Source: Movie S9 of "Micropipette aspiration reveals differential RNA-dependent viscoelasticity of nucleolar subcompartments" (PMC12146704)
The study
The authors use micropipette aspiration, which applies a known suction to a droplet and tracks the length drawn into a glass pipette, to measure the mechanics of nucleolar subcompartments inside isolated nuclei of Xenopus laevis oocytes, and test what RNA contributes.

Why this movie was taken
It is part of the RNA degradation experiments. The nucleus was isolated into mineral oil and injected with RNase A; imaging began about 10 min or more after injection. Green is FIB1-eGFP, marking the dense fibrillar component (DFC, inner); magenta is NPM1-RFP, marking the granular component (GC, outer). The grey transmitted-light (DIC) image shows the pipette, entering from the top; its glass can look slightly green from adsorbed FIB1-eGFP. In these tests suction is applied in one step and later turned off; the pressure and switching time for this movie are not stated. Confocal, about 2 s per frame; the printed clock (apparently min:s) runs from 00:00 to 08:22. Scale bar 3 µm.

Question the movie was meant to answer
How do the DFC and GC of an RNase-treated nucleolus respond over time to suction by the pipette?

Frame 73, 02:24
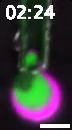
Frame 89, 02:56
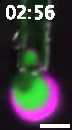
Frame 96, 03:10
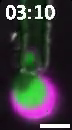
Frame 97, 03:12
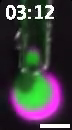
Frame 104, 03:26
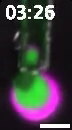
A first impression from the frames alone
The GC enters after the DFC, overtakes it and collects as a cap at its leading tip. Seen: the bulb enters with no clear NPM1 on it. A faint NPM1 fringe is present by about 02:22, a distinct crescent by 03:48-04:02, and a full dome by about 06:24, with weak NPM1 along the flank and at the rim beside the thick shell. The two signals stay separate. Inference: GC creeps along that wall and spreads over the DFC, so DFC-inside/GC-outside layering may still be favoured after RNase. What is odd is that GC collects at the front and does not form an even sheath. Drag by fluid moving up the bore could carry it there. The cap could also grow from soluble NPM1 in the nucleoplasm, because no continuous GC stream is resolved.

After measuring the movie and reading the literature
Outer nucleolar layer overtakes the core in a pipette
In the one RNase-treated frog nucleolus filmed while being sucked into a glass pipette, the inner core went in with no detectable outer layer on its tip, and about two minutes later the outer layer appeared there and grew into a cap.

In the nucleolus the GC normally wraps the DFC. In this RNase-treated nucleolus the pipette met a side where the GC shell looks thin, and the DFC went in first. The finding concerns one nucleolus (1 of 1 filmed during aspiration after RNase).

What is seen: NPM1 at the bulb tip is at background through frame 65, rises between frames 67 and 73 (02:12-02:24), and becomes a cap. The right flank, beside the thick shell, crosses threshold at frame 67, the tip at 69 and the left flank only at 100. The NPM1 lead over FIB1 grows from about 0.45 to 0.80 µm. It grows in three of four focus-stable intervals and shows no significant trend in the first.

What counts against it: four jumps that look like refocusing or pipette shifts contain more than half of the intensity rise, and one coincides with onset. Focus alone is unlikely, because early frames of nearly the same bulb brightness have no cap while strongly defocused frame 96 keeps one. But a GC film too thin to detect may have been there from the start; the authors say one always is.

The untreated comparison points the other way. In Movie S2, both measured DFC entries have GC ahead from the start and the lead shrinks. In Fig. S4, about six untreated traces stay flat or shorten. These are not matched controls, since none began with DFC first. RNase, entry geometry and shell thickness cannot be separated.

The best reading is that GC flowed from the thick shell along the DFC flank and covered its tip. Source and driving force are untested: there is no bleaching, z-stack or pressure-off record. In Movie S8, another RNase-treated example, a cap persists while the plug moves back out. Upward drag is therefore not needed to keep a cap, but it may have helped build this one. Wetting is plausible given the higher apparent tension reported after RNase, though one of four values in Fig. S10C is as low as untreated.

The cap is visible in Fig. 4H, absent at 150 s and present at 300 s. The passages read note a thinner GC layer and possible confounding flow, not the cap's arrival. Engulfment of one condensate by another is known, for example in PMC12232295. What remains new is one case of GC arriving late and lengthening at the tip of an aspirated core. It matters mainly because the composition of the aspirated tip changes during the mechanical test.

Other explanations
1. Coat of full thickness present but out of focus, about 10%. For: onset coincides with a jump (bulb 110 to 124). Against: equally or nearly equally bright early frames lack a cap; defocused frame 96 keeps it.
2. Thin coat below detection from the start, later thickened, about 45% and compatible with inflow. For: authors say a thin GC film always surrounds the DFC; weak early tip signal. Then GC thickens rather than arrives.
3. Growth from dissolved NPM1, about 15%. For: no stream resolved. Against: one-sided, abrupt start. Untested.
4. Suction drag carries GC to the front, about 40% as a main contributor; compatible with the best explanation. For: lead grows under suction. In S8 the plug moves back out and the cap does not shrink (0.8 to about 1.0-1.1 µm), so upward drag is not needed to keep a cap. S8 cannot say how the S9 cap formed. In untreated S2, suction shortens the lead, so drag alone does not always build a cap.
5. Channel offset or bleed-through, under 2%: lead goes from undetectable to 0.8 µm within one movie.

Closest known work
PMC12146704 (source, opened): shows the same cap in Fig. 4G,H, the GC film, and untreated plugs that stay constant or shorten (Fig. S4). Left as new: the cap's late, one-sided arrival and its lengthening.
PMC12232295 (opened by passages): coacervates with full, partial or no engulfment set by interfacial tensions, including an engulfing event between about 460 and 470 s. Same: one liquid phase covering another. Differs: synthetic coacervates, no pipette, flow or RNase.
PMC13679093 (search opening only, not opened): simulated confined compound droplets; a lead.
PMC13228488 (search opening only, not opened): nucleolar layering in zebrafish oogenesis; no aspiration mentioned in the opening.
No search result reported GC overtaking DFC in a pipette.

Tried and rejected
- Raw NPM1 peak as growth curve: rejected for jumps at frames 67, 97, 144, 201; replaced by within-interval ratio and lead length.
- Repeated frames: none.
- Shell loss as mass budget: shell saturated, no clear trend.
- S4 as control: bleed-through and DIC dominate. S5: GC already ahead at frame 1.
- First S2 lead script failed on an empty threshold; rerun worked: 11.4 to 8.0 px and 5.2 to 2.2 px, rho -0.91 and -0.48.
- First S8 flank measure failed at blurred frame 5; left out of the second pass.

